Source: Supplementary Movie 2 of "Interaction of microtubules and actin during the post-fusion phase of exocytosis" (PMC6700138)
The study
The authors use primary alveolar type II cells isolated from rat lungs, which release surfactant from large secretory vesicles (over 1 µm). They stimulate secretion with ATP, follow single vesicles fusing with the plasma membrane, and ask how microtubules and actin behave around them.

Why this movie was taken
It shows part of one living cell expressing two markers. CLIP170-mEmerald (green, left panel) labels the growing tips of microtubules; actin-DsRed (red, right panel) labels actin. Both panels show the same region. In these experiments vesicles were also stained with LysoTracker Blue to detect fusion, but that channel is not shown here. White arrows mark the same two sites in both panels, chosen by the authors around vesicles. No drug or gene silencing is described for this movie. Fluorescence microscope, 40x oil objective, 1 frame per 1.5 s, 200 frames, printed clock 0 to 298 s. No scale bar. The exact moment of ATP addition is not stated.

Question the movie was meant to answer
Where are growing microtubule tips relative to actin and vesicles in a secreting cell, and does either signal change over time at the marked sites?

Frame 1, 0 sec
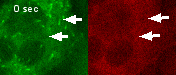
The alveolar type II cell stores surfactant in lamellar bodies, secretory vesicles over 1 µm wide. ATP acts on purinergic receptors and raises calcium, which drives these vesicles to fuse with the plasma membrane. Surfactant is sticky and leaves slowly, and earlier work on these cells shows that an actin coat assembles on the fused vesicle and contracts to squeeze it out. Microtubules are less well understood here. CLIP170 binds only their growing plus ends, so each comet marks a polymerising tip, and the movie asks whether those tips and actin change around vesicles.

At this moment the microtubule array is actively growing: short CLIP170 comets are scattered through the cytoplasm, densest near the cell margin and around rounded areas poor in both markers. Their varied orientations suggest that growth is not aimed at a single site, though direction needs later frames. The rounded areas exclude cytoplasm, so they are probably large vesicles or, for the broadest, the nucleus; without LysoTracker or a scale bar I cannot decide. Actin-DsRed is diffuse and grainy, probably mostly unassembled or unresolved actin, with no ring or coat at either marked site. Nothing yet shows fusion, so this looks like a pre-coat state, and I cannot tell whether ATP has been added.

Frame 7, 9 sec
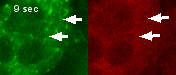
Microtubule plus ends are steadily elongating through the cytoplasm, which settles the direction question left open at 0 sec. Individual CLIP170 comets can be followed for several seconds, and they travel different ways. One leaves the edge of the lower rounded area and advances toward the lower marked site. Another, deeper in the cytoplasm, creeps toward the cell margin, while tips between the two marked sites run the opposite way. So the array is not growing toward one target, as first suspected.

The comet nearing the lower site is still short of it at 9 sec, and CLIP170 does not build up or linger at either site. One passing tip fits ordinary microtubule turnover and does not show recruitment to a vesicle. New tubulin adding at the ends, with CLIP170 releasing from the older lattice behind, would explain the moving comets.

Actin-DsRed stays diffuse, with no ring or patch at either site, so there is still no sign of coat assembly after fusion.

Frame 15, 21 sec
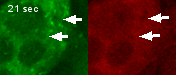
Microtubules keep growing past the marked sites without stopping. The plus end that was approaching the lower site reaches it by about 15 sec, stays beside it for only a frame or two, then continues toward the upper site, so by 21 sec its CLIP170 comet lies beyond the lower mark. That strengthens the earlier reading of ordinary growth, since a tip captured by a vesicle should linger or build up CLIP170. Another tip between the two sites grows inward, away from the margin, and comes close to other comets, so neighbouring microtubules still grow in opposing directions.

Beside the upper site, a small area poor in CLIP170 becomes clearer by 21 sec, with comets around it. Actin-DsRed is low in the same place, and has been since the start once the grain is averaged over several frames, so this is probably a real vesicle excluding cytoplasm. The softer look of some frames extends to the empty background outside the cell, so it says little about focus or about the comets.

Actin forms no rim around this vesicle and no coat at the lower site, so there is no sign of a response to fusion.

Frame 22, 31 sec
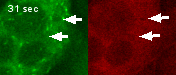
Microtubule plus ends are now growing along the edge of the probable vesicle at the upper site. One of the two tips that lay just below it at 21 sec grows along its margin-facing side and reaches the upper mark by about 30 sec. It is still close there at 31 sec, too briefly to count as capture. Other tips lie along the inner side. Microtubules may simply be squeezed into the narrow cytoplasm around a large organelle, which would place tips beside it without any recruitment signal.

The same small area stays poor in both CLIP170 and Actin-DsRed across these frames, as an intact vesicle excluding cytoplasm would. Comets look sharper from about 28 sec, but the background outside the cell sharpens with them, so this is not a burst of polymerisation.

Between the sites, two comets approach the lower mark but remain short of it. Actin-DsRed forms no ring or patch at either site, so tips can reach a probable vesicle without a detectable actin coat.

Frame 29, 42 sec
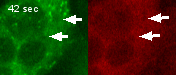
Microtubule tips keep turning over near both marked sites, and neither site holds on to them. The plus end that had reached the upper site stays close until about 36 sec, longer than I expected, but its CLIP170 does not build up. By 42 sec the nearest comets lie farther along the margin, so slow growth past the site still fits better than capture. Of the tips nearing the lower site, the leading one fades at about 39 sec, still short of the mark. It may have paused or begun shrinking, since CLIP170 leaves an end that stops growing, or it may have left the focal plane.

The comets that crossed the lower rounded area are no longer seen there by 42 sec, probably because those tips, growing above or below the organelle, stopped or moved on. The probable vesicle beside the upper site looks less distinct in single frames, yet its signal stays low in both markers through this interval, so it has neither moved nor collapsed. Actin still forms no coat around it or at the lower site.

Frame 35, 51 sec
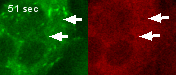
Growing microtubules are following the cell's boundaries. Along the margin beside the lower rounded area, CLIP170-tipped ends line up almost end to end and the leading one advances along the cell edge, while another tip creeps along that organelle's upper rim, away from the lower site. Crowding between membrane and organelle probably steers them, though older microtubules could also serve as tracks. Another tip crosses the broad rounded area instead, so microtubules probably pass above or below it.

Near the upper site, several tips crowd together and briefly look like a small ring at about 45 to 46 sec, but they separate into strands by 48 sec. Overlapping growing ends explain this better than a CLIP170 coat. A brighter streak farther inward persists, perhaps several tips in one bundle, but it is not at the mark.

Beside the lower mark both markers begin to dip at about 48 to 51 sec, perhaps a vesicle coming into view. Actin still forms no clear ring or patch at either site.

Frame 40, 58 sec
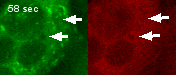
A vesicle becomes visible beside the lower mark, and actin starts to gather around it. Between about 48 and 58 sec both CLIP170 and Actin-DsRed fall in one small spot there, as they would where an organelle excludes cytoplasm, while actin just around the spot begins to rise. Single frames show little more than a faint dark spot in the grain. A vesicle moving into the focal plane would also darken the spot, but the CLIP170 level around it does not rise with the actin, which favours actin recruitment. In earlier work, coats on these vesicles formed about 7 sec after fusion (PMC4359923), so fusion just before this is likely but unseen.

Microtubule growth also fills the strip between the two sites without settling on either. From about 54 sec, CLIP170-tipped ends appear below the bright inner bundle, and by 58 sec they form a loose chain leading toward the lower site. Just above the upper site, the margin tips lengthen into a streak by 52 sec and form a curved, hook-like arc by 58 sec, which does not close around the mark.

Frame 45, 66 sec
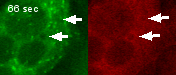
The vesicle at the lower site now carries an actin rim. By 63 to 66 sec Actin-DsRed around its dark centre is over a tenth brighter than before 50 sec, and the centre is poor in CLIP170 as well. In a single frame the rim is hardly above the grain, but averaging neighbouring frames brings out a closed outline. A thin coat forming after fusion is the likeliest cause, though fusion itself cannot be seen here.

Growing microtubules in the strip between the two sites are moving away from the lower site, which corrects my 58 sec reading of a chain leading toward it. The clearest plus end appears just above the lower mark at about 61 sec and advances toward the inner bundle by 66 sec, and a neighbouring one drifts the same way. Above the upper site, the hook-like arc breaks into separate tips by 63 sec, so it was probably a chance alignment of growing ends. Along the outer side of the lower rounded area, tips again form a line parallel to the cell edge, in keeping with steering by the narrow cytoplasm.

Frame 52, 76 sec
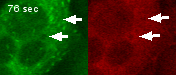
Microtubule plus ends are growing across the broad rounded area as well as around it. The CLIP170 comet between the lower marked site and the lower organelle barely moves until about 69 sec, then advances into this area, drawing out into a streak at 73 sec. Two tips farther inside creep away from the marked sites, so growth continues in different directions with no shared pull toward a vesicle. The slow-then-fast advance could be a pause followed by renewed growth, or a tip changing depth as it passes over or under the organelle. Another comet stays near the junction of the rounded areas from 72 sec and is brighter at 76 sec, so tips can linger away from the marks too.

The lower vesicle keeps its actin coat. Its rim comes and goes in single frames, but that is grain: averaged over several frames, the rim stays brighter than the dark centre throughout and is still gaining slightly, to nearly a fifth above its level before 50 sec. CLIP170 forms no matching ring.

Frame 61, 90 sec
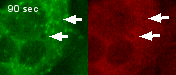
Microtubule plus ends regroup in the strip between the two marked sites, while the lower vesicle keeps its actin coat. The inner bundle of tips breaks up by 81 sec. At 84 to 85 sec, CLIP170-tipped ends briefly line a gap below the upper site as an incomplete ring, but by 87 to 90 sec they are separate comets and some lie closer to the lower mark. A lasting cage around a vesicle should hold its shape, so this was probably tips growing past an organelle or aligning by chance.

Beside the lower mark, Actin-DsRed encircles the CLIP170-poor centre through the whole interval once grain is averaged out, at a steady brightness and size. A thin coat that has formed but not yet squeezed the vesicle would look like this; without LysoTracker the fusion behind it is inferred. CLIP170 does not build up there.

The vesicle beside the upper mark now shows the first hint of an actin rim too. Actin around its dark centre has edged a few percent above the nearby cytoplasm, too little to call a coat unless it grows.

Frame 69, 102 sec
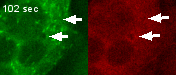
Microtubules between the two sites now grow with a shared direction, past vesicles that both carry some actin. From about 94 sec, three CLIP170-tipped ends advance side by side from below the upper site toward the lower one, unlike the opposing growth seen earlier in this strip. They are still short of the mark at 102 sec, so a common corridor or older microtubule tracks explain them as well as attraction to a vesicle. Another tip on the margin side of the lower site barely moves from 94 sec, perhaps paused or growing slowly, but tips have lingered away from the marks too.

Actin-DsRed continues to outline the lower vesicle's dark centre, matching the CLIP170-poor spot. It looks blurred at 97 sec and distinct at 102 sec, but the background outside the cell varies in sharpness too, so the coat itself has not changed. It neither brightens further nor shrinks, so contraction has not visibly begun. CLIP170 forms no matching ring. At the upper site, the faint actin rim is still present around a vesicle centre that is a little less dark than at the start.

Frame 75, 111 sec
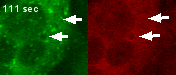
Microtubule plus ends now reach the edge of the coated vesicle at the lower site, the closest association there so far. Of the tips advancing side by side at 102 sec, the leading one grows to the vesicle's upper inner side by about 106 sec and then fades, while the next creeps up to its upper edge by 111 sec. A tip below the vesicle also moves inward along its lower side from 108 sec. CLIP170 therefore flanks the dark centre without forming a closed ring. Microtubules may be growing around the vesicle, but crowding in this corridor could do the same without capture.

The actin coat stays in place around that vesicle with no sign of strengthening or contraction; the grain hides it in the single frame at 111 sec.

Another tip creeps to the upper mark by 109 sec, and CLIP170 brightens along the margin above it. Several ends may be converging there, next to a vesicle whose actin rim remains faint.

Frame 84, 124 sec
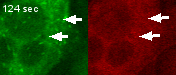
Microtubule ends pass the lower vesicle and keep growing, while its thin actin coat persists. The CLIP170-tipped ends beside and below the vesicle move slowly inward, away from it, and become clear streaks by 124 sec. Others reach its upper outer edge by about 115 to 117 sec, then fade by 120 sec. The flanking arrangement at 111 sec was therefore transient, which favours growth through a crowded corridor over capture.

Actin-DsRed encircles the vesicle throughout, more or less clearly as grain varies from frame to frame. The rim neither brightens steadily nor closes in, so contraction is not evident.

At the upper site, one plus end grows along the margin to the mark by about 120 sec and remains near it, while another approaches from the opposite direction. The convergence suspected at 111 sec is now visible. It takes place on the margin side of a vesicle whose actin rim is becoming more believable: averaged over frames, actin encircles the centre while the centre itself grows less dark, as it would if the vesicle were slowly narrowing or actin were thickening over it.

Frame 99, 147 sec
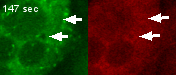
Microtubule ends now stay at the upper site much longer than before, beside a vesicle that has its own actin rim. CLIP170 remains at the upper mark from 124 to 139 sec, lengthening along the cell edge by 135 sec, then resolves into spots above and below the mark by 144 to 147 sec. This weakens my earlier view that tips only pass by. Ends may pause or be held at the cortex there, but successive tips arriving along the margin would look similar. Just inside them, Actin-DsRed averaged over frames forms a small ring nearly a tenth brighter than the cytoplasm around a shrunken dark centre, probably a coat on a fused vesicle. The tips lie between this ring and the cell edge and do not encircle it.

At the lower site, tips pass beneath the vesicle at 129 to 132 sec, and others lie on its inner and lower sides by 144 to 147 sec, without a closed ring. Its actin coat is present throughout, and the CLIP170-poor centre stays clear. Narrowing is at most slight, so contraction is not evident there.

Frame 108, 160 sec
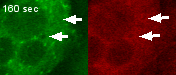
The tips held at the upper site let go, so any tethering there was temporary. The CLIP170 spot just below the mark at 147 sec moves farther from it along the margin by 150 to 153 sec, while the tips above form a short arc and shift away in the opposite direction by 156 sec. By 160 sec no distinct comet remains at the mark. Microtubules probably paused at or skimmed the cortex and then resumed growth, which weakens the idea of lasting capture I raised at 147 sec. The actin rim around the vesicle there stays after they leave, so it does not depend on those tips remaining.

Around the lower vesicle, one tip draws away from its inner side by 153 sec, and a bright cluster stays nearby from 156 to 160 sec, between the large rounded areas. Another tip creeps outward below the mark. These tips pass the vesicle without enclosing it. Its actin coat persists across the interval, including at 156 sec when grain obscures it, with no contraction evident.

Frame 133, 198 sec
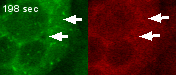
Both marked vesicles now carry actin coats, at different stages. At the lower site Actin-DsRed surrounds the dark centre as a closed ring across the whole interval. Single frames at 172 and 180 sec show it best and those near 198 sec worst, but averaging shows the ring and the CLIP170-poor centre still there after 195 sec. It does not clearly narrow. Its coat has lasted over two minutes, slow but compatible with earlier work, in which about a third of coats had not fully contracted within 10 min (PMC4359923). At the upper site the rim has brightened to over a tenth above the cytoplasm, and its dark centre is smaller and shallower, so this vesicle is probably being compressed.

CLIP170 builds no ring around either. A bright tip just above the lower vesicle at 172 sec is gone from there by 180 sec, and others scatter around it. Streaks across the lower rounded area at 180 to 186 sec again suggest microtubules growing over or under that organelle. A plus end lies just above the upper mark at 198 sec. Thus the coats persist while nearby tips turn over.

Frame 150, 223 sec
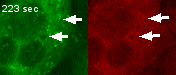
The upper vesicle's coat closes. At about 201 sec the dark centre beside the upper mark fills with Actin-DsRed within a few seconds, and a compact actin patch about a fifth brighter than the cytoplasm stays there to 223 sec. Its earlier rim and slowly shrinking centre make this look like the end of vesicle compression. A vesicle shifting in depth could also fill the ring, but would less easily leave a stable bright patch. A plus end touches the mark at 207 sec, and another lies at the patch's edge by 220 to 223 sec, so CLIP170-tipped ends reach the closed coat, and CLIP170 over it edges upward.

The lower vesicle keeps its open coat, and microtubule ends briefly hug it. At 210 sec a curved CLIP170 streak follows its upper inner side while another tip lies below, but the arc is farther inward by 214 sec and lost by 219 sec, so a tip bending around the vesicle explains it better than a lasting CLIP170 structure. Between the sites, a cluster of tips barely moves from 207 to 210 sec, then extends toward the lower mark, with one reaching it by 223 sec.

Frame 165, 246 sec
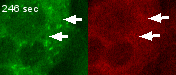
Microtubule ends gather around both vesicles. At the upper site a CLIP170 streak lies along the edge of the compact actin patch at 225 sec, and from about 228 to 237 sec several tips form a loose, broken loop around it; CLIP170 over the patch is about a tenth higher than before the coat closed. The tips then move on, and by 243 to 246 sec they lie below the mark while the patch stays. This is convergence of growing ends on a compressed coat, brief and without a lasting cage.

At the lower site a CLIP170 streak extends toward the mark at 228 sec, a tip lies at the vesicle's edge by 231 sec, and from 234 to 246 sec comets gather just below the mark, beside the large lower organelle. As they do, the CLIP170-poor centre starts to fill, partly perhaps through overlap with these tips. The actin ring is hard to see in single frames after 234 sec, but averaged over frames it remains around a dark centre. It is at most slightly narrower, so compression may be beginning.

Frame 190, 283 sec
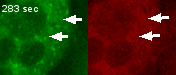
The lower vesicle now narrows. Averaged over frames, its actin ring shrinks by about a fifth from its earlier diameter by 254 to 272 sec, and Actin-DsRed and CLIP170 both fill the dark centre progressively, until by 276 to 283 sec only a small dimple is left. The rim stays as bright as before, so the coat is closing in and has not disassembled, even though single frames are too grainy to show it. Contraction squeezing the vesicle is the best explanation; a vesicle drifting in depth would also shrink the ring, and surfactant release is not reported by these markers.

Microtubules keep growing around it. CLIP170-tipped ends form a chain past the lower mark at 252 sec that is gone by 258 sec, and several line the large organelle's upper rim at 283 sec. At the upper site the compact actin patch persists. A tip lies at the mark at 264 sec but does not stay, and CLIP170 over the patch rises again at about 270 to 276 sec, so ends revisit a coat that has already closed.

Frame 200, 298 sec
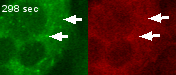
The lower coat closes completely. By about 291 sec the last dark dimple is gone, and by 294 to 298 sec a compact Actin-DsRed patch, brighter than the former ring, stands where the vesicle was. Following the narrowing seen up to 283 sec, this is most simply the end of coat contraction, although movement in depth cannot be excluded and surfactant release is not shown. CLIP170 rises over the same spot, from well below its surroundings to clearly above them. Cytoplasm refilling the space would restore it only to their level, so plus ends are probably converging on the compressed coat, although binding of CLIP170 to actin filaments, shown in vitro (PMC9062740), could contribute.

Elsewhere microtubules keep growing: a tip on the large lower organelle's outer rim lengthens into a long CLIP170 streak by 298 sec, again following its curve. Tips lie near the upper mark at 286 to 288 sec and then fade, beside an actin patch that is still there.

Over the movie, each marked vesicle gained an actin rim that ended as a compact patch, while plus ends visited throughout and CLIP170 rose over each patch without forming a lasting ring.

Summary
Alveolar type II cells store surfactant in large vesicles. In earlier work on these cells, actin coats vesicles after fusion and contracts to squeeze surfactant out (PMC4359923). Here, microtubules kept growing throughout: CLIP170-tipped ends moved in varied directions, with runs along the cell margin, around large organelles and through the strip between the marked sites (51, 102 sec).

Both marked vesicles passed from an open actin rim to a compact actin patch, best seen when grain is averaged over several frames. The upper vesicle was a dark spot in actin from the start, gained a faint rim by about 90 sec that was believable by 135 to 147 sec, and filled within a few seconds at about 201 sec; the patch lasted to the end. The lower vesicle appeared at about 48 to 58 sec, had a coat by 66 sec and kept it nearly unchanged for over two and a half minutes. Its ring then shrank by about a fifth by 254 to 272 sec and closed to a patch by 291 to 298 sec.

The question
The movie answers this fairly well. Growing tips lie throughout the cytoplasm and often pass beside both vesicles, but form no lasting ring around the open coats (111, 210 sec, lower). Actin changes at both sites: rim, narrowing, compact patch. CLIP170 changes too. It is low inside each vesicle while visible as an open space and rises as the coat closes: modestly and variably over the upper patch, with tips looped around it at 228 to 237 sec and a second rise at 270 to 276 sec, and more strongly at the lower site, where by 294 to 298 sec it exceeds its surroundings. Growing ends therefore converge mainly on compressed coats. Without LysoTracker and ATP timing, fusion is inferred, and the frames do not show whether microtubules affect the coat.

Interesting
First, the two coats closed about 90 sec apart and at different speeds. The lower stayed open for over 150 sec, then narrowed; the upper cavity shrank slowly, then filled abruptly. I am confident that both became compact, less so that movement in depth played no part. Fast z-stacks with LysoTracker, a membrane marker and a surfactant dye would test this, and myosin inhibition would test contraction.

Second, CLIP170 rises where actin is compressed. Plus ends may be captured there, or crowd into space the vesicle has left, or CLIP170 may bind the dense actin itself, as it can in vitro (PMC9062740). My confidence in the rise is moderate, in the cause low; imaging tubulin alongside CLIP170, or a CLIP170 mutant that cannot bind actin, would separate these.

Third, tips stayed at the upper mark from about 124 to 147 sec, beside a vesicle with an open actin rim, and left before it closed. They may pause at a cortical anchor, but successive arrivals would look similar. Faster imaging with a cortical linker such as CLASP, then its depletion, could tell. Plus ends also repeatedly follow the margin and the large lower organelle (51, 283 to 298 sec), probably guided by confined cytoplasm or older microtubules.

